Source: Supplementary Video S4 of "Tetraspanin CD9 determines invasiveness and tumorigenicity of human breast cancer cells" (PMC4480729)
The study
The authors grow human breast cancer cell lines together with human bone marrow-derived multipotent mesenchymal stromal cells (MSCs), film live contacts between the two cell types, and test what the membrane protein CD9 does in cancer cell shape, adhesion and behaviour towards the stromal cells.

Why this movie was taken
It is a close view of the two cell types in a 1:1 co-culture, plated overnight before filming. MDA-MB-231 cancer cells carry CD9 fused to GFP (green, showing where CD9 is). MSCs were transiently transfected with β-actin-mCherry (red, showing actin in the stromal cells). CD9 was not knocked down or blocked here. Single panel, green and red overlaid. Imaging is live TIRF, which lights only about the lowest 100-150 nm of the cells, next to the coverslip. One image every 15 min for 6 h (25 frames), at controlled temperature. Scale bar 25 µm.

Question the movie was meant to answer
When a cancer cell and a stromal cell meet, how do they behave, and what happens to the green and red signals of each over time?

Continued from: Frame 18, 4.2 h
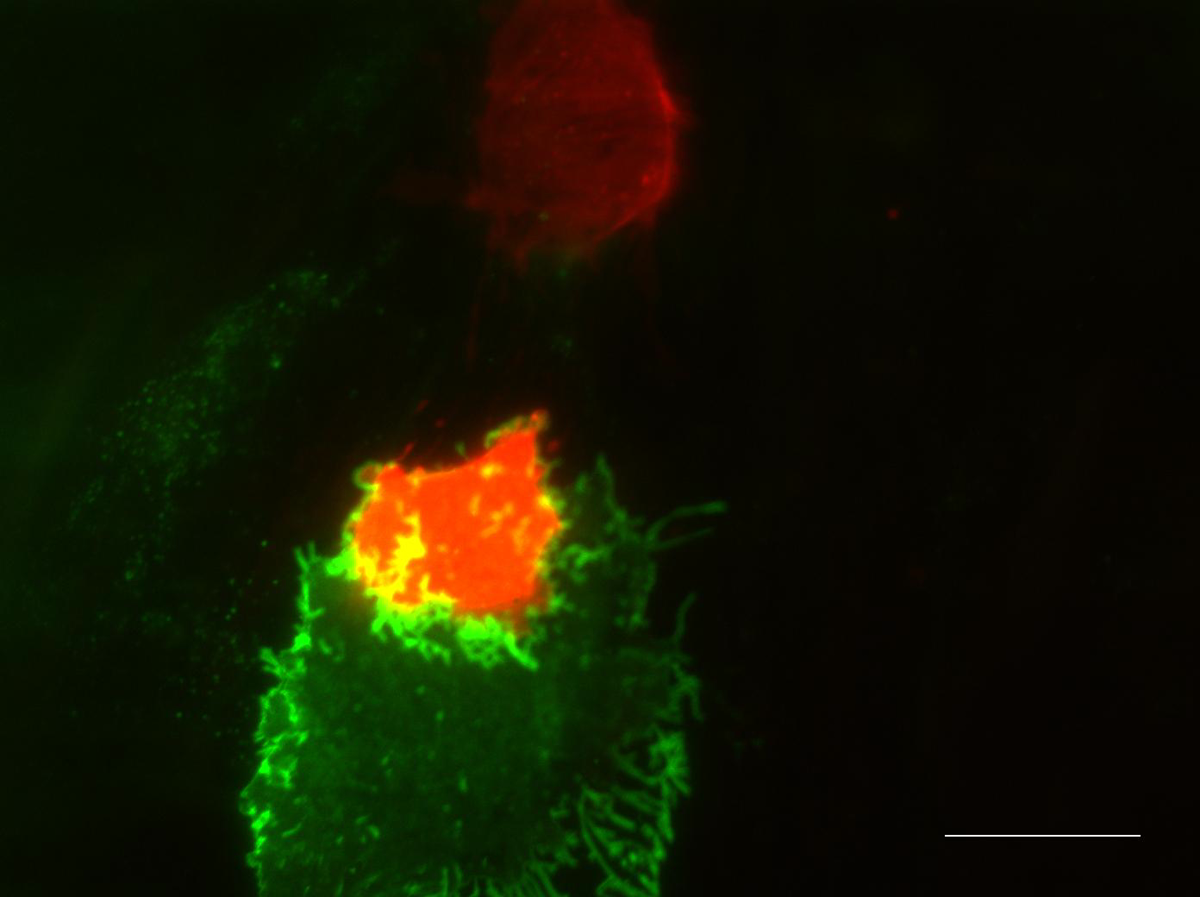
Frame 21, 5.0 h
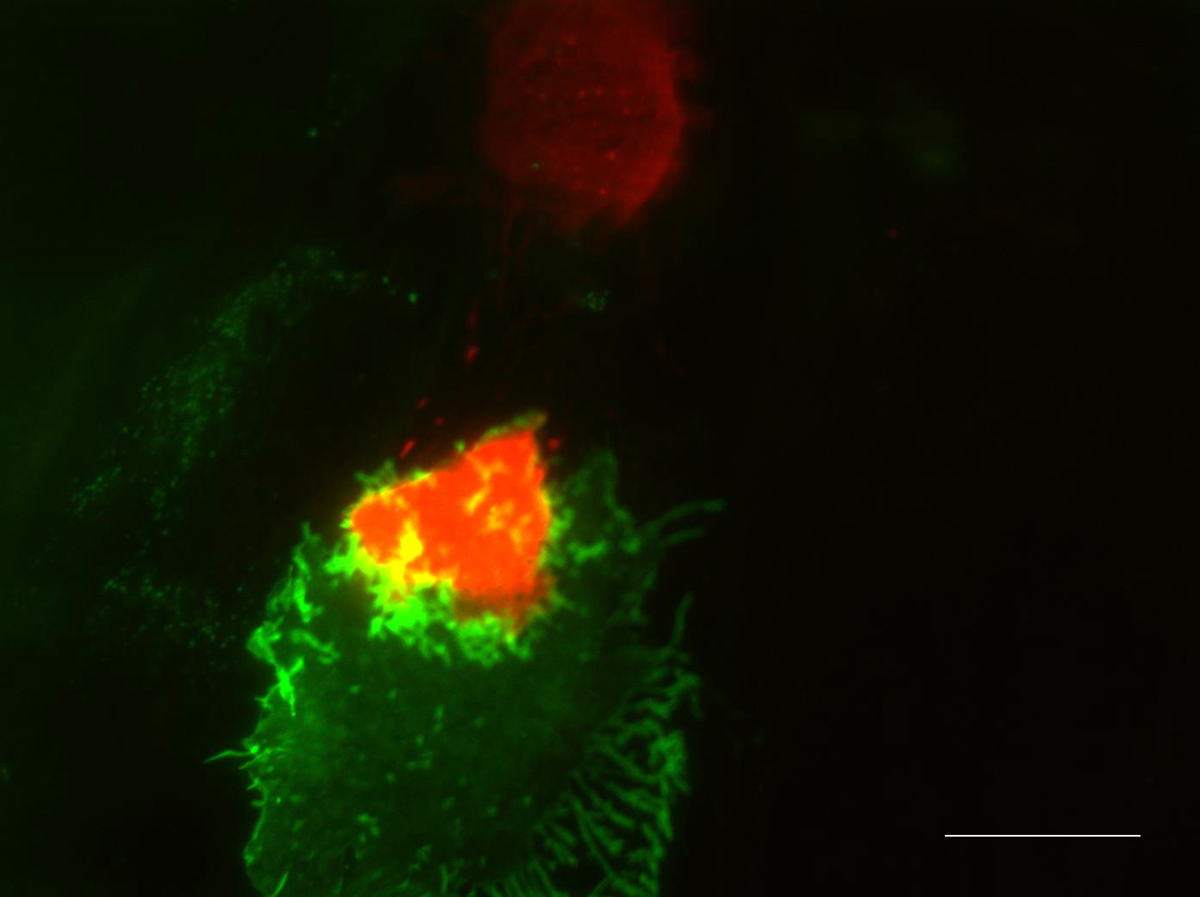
The patch at the contact appears to lose one of the two anchors that held its bowed edge. By 4.5 h its corner away from the horn has drawn in, and the loop there has given way to short CD9-rich fibres. The bowed edge then straightens into a slope, as expected when an adhesion releases under contractile load, and the patch shrinks by about a tenth. The horn behaves differently: actin fills its tip as a knob at 4.5 h, then recedes by 5.0 h, leaving a CD9-lined tip. The patch is still cycling, without net advance toward the MSC. Diffuse actin also reaches further among the CD9 mesh on the cancer side, so that overlap persists.

The cancer cell's left margin collapses from loops into thick branched CD9 folds and outward spikes, while its lower right flank withdraws further along its fibres.

The MSC body steps back by about 4 µm, almost all of it by 4.5 h, as if a set of adhesions let go together. Its actin-rich right margin then dims and rows of puncta appear, perhaps from stress-fibre remodelling or altered contact with the glass. Actin beads left in the gap probably mark retraction fibres breaking up. A cluster of CD9-channel puncta a few micrometres across brightens in the same gap; it could be shed membrane or vesicles in an unlabelled cell.

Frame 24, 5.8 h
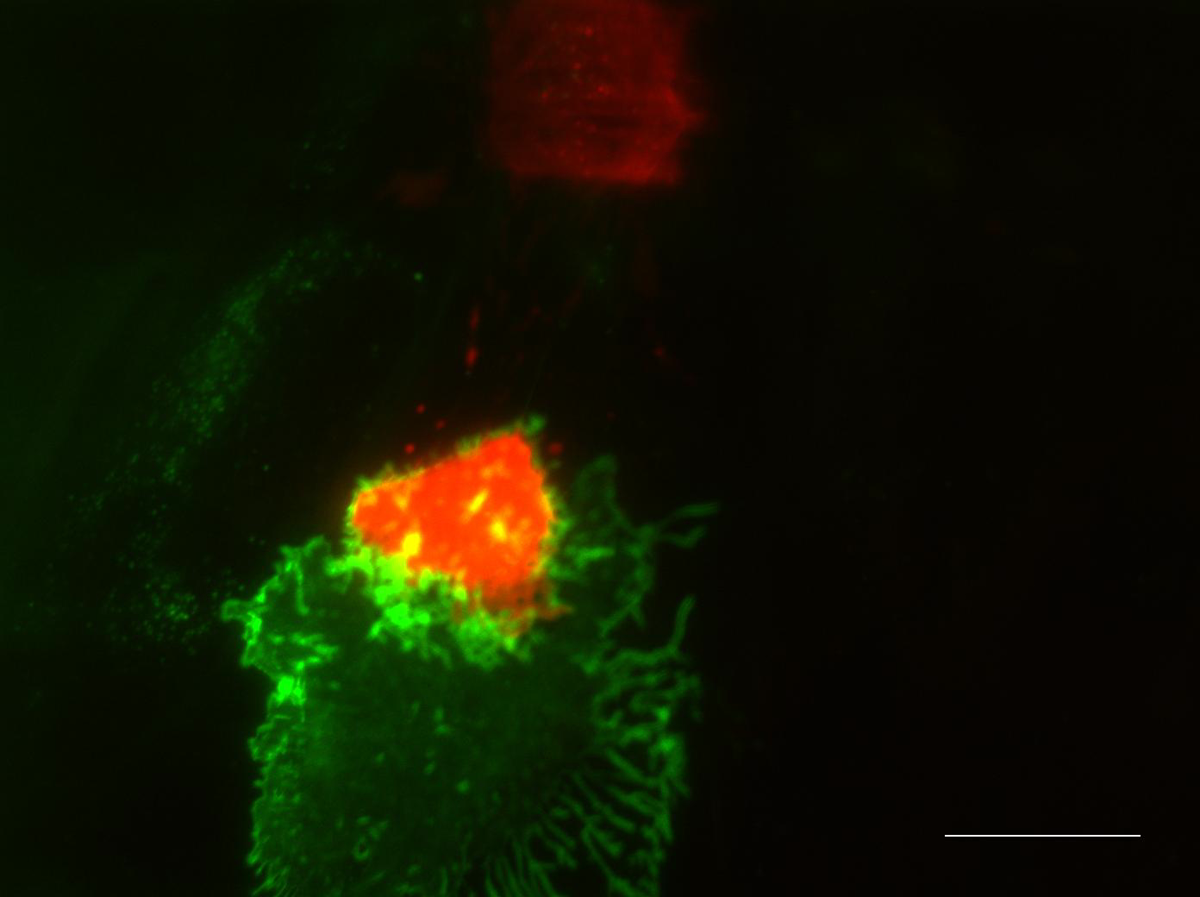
The patch at the contact keeps cycling at its MSC-facing edge while creeping deeper into the cancer-side overlap. Actin refills the horn to its tip by 5.2 h and withdraws by 5.8 h, leaving a blunt end and a CD9-lined tip. The margin bows inward with the refill before straightening again, so the anchor release I inferred was probably only partial. On the opposite side, dimmer actin spreads among the CD9 mesh and ends in a small foot, suggesting slow protrusion along or beside cancer membrane.

The cancer cell moves unevenly. Its collapsed left margin re-spreads into a broad lobe, still edged and crossed by CD9-rich folds, another turn of its probing cycle. Its right flank, just below the patch, pulls in by roughly 10 µm and uncovers a new row of thick CD9-rich fibres, while the older fibres lower down stay anchored. The retraction is therefore spreading along this flank toward the contact.

The MSC body pulls in its tapered end by 5.5 h and squares off, with actin bundles running across it, as expected of contractile bundling along a trailing edge. It does not reconnect. An actin streak in the gap rounds into a bead, supporting retraction-fibre breakup.

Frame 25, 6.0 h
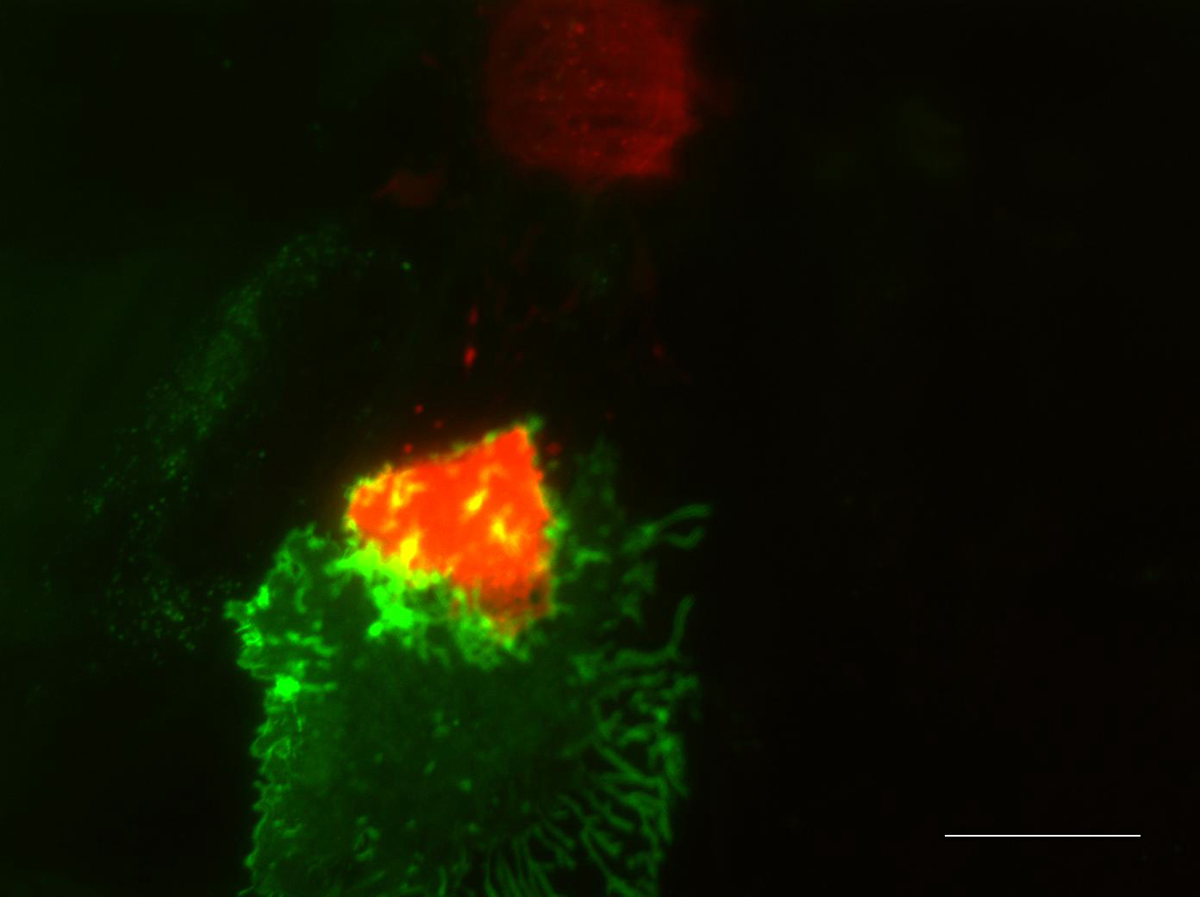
The patch at the contact ends the movie still cycling: actin refills its MSC-facing horn to a sharp point, while the small foot on the cancer side draws back. The foot was therefore a short-lived probe, though dimmer, hole-pierced actin still overlaps the CD9 mesh. CD9-rich streaks spread across the patch's left corner, probably as membrane folds or closer apposition to the glass, and part of the mesh condenses into thick clumps, suggesting local membrane folding or gathering.

The cancer cell keeps its left lobe, but the folds there break into shorter pieces. Its thin lobe right of the patch fades, by retracting or lifting from the glass.

The MSC body rounds its squared trailing edge and loses its side spike, probably through adhesion release.

Over six hours, the MSC body withdrew and never visibly re-established contact, while actin-rich cytoplasm stayed dynamic against the cancer cell. Its owner remains unresolved, and without CD9 perturbation, this movie cannot assign CD9 a causal role.

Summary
Cancer and stromal cells meet through adhesive membranes that actin and myosin continually pull on, extend and release. At 0.0 h the MSC's bright actin sheet ran into a CD9-lined zone at the cancer cell's edge. By 0.2 h it had narrowed to a neck, and by 0.5 h both sheet and link had gone near the glass. The MSC margin facing the contact then retreated by about 21 µm from 0.5 to 6.0 h, in steps, leaving actin-positive retraction fibres that partly broke into beads by 5.0–6.0 h. A second actin band flared briefly at its far end (1.2–2.0 h).

The patch left at the contact stayed active. It showed parallel actin bundles at 1.2 h, rounded up by 2.0 h, spread again by 2.8 h, then repeatedly extended and withdrew a horn along its CD9-rich trail from 3.0 to 6.0 h. The cancer cell cycled its left margin between lobes and spikes with a net outward spread, while its right flank drew in, leaving anchored CD9-rich fibres. Myosin contraction and adhesion release probably drove these changes, but neither was imaged.

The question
Partly answered. The main MSC body separated without visibly reconnecting, while the cancer cell stayed and kept remodelling its edge. CD9 remained in the cancer cell's ventral membrane and was concentrated in its ruffles, fibres and contact mesh, changing in arrangement (compare 0.0, 2.8 and 6.0 h). Actin signal in the patch rose to saturation between 1.2 and 2.8 h. The MSC body had dimmed mainly by 0.5 h, when its bright sheet vanished, and then stayed nearly steady, so exposure or bleaching does not explain the patch's rise. Gain in actin and closer contact with the glass both could.

Actin-bearing material stayed with the cancer cell when the MSC left, as transfer from the MSC would predict. The zone carried both signals from the first frame, however, so no entry was filmed, and overlap remains possible. No actin-mCherry rise was detectable in the rest of the cancer cell's ventral layer, so the patch's contents did not visibly mix with it. The movie does not show who owns the patch or what CD9 does; it follows one encounter without an uncontacted control.

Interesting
1. The double-positive patch outlasts the MSC link and keeps protruding. It could be a severed MSC fragment taken up or sleeved by the cancer cell, a tethered lobe, a separate MSC wrapped in cancer membrane, or a separate double-positive cell. Recent full fusion with the main cancer cell fits poorly with actin staying confined to the patch. I am confident it is active, but not of its origin. Nuclear labels, distinct membrane dyes for each cell type and confocal stacks from before contact would test this.

2. The patch re-extends its horn where its CD9-rich trail remained (2.8–6.0 h). Retraction fibres guide daughter cells as they re-spread after division [PMC7614879], so anchored membrane may guide it here. The repeated location is clear, but guidance is a guess. Laser-cutting the trail, imaging integrins and depleting CD9 in the cancer cells would test it.

3. Retraction leaves CD9-rich fibres on the cancer cell, and MSC fibres break into actin beads (5.0–6.0 h). Tetraspanin-rich retraction fibres can form migrasomes, which have been reported in MDA-MB-231 cells [PMC10120322], so material might be left for neighbours. Fibre persistence is clear; migrasome formation is speculative. Faster imaging with TSPAN4 and integrin markers, electron microscopy and uptake assays would test it.

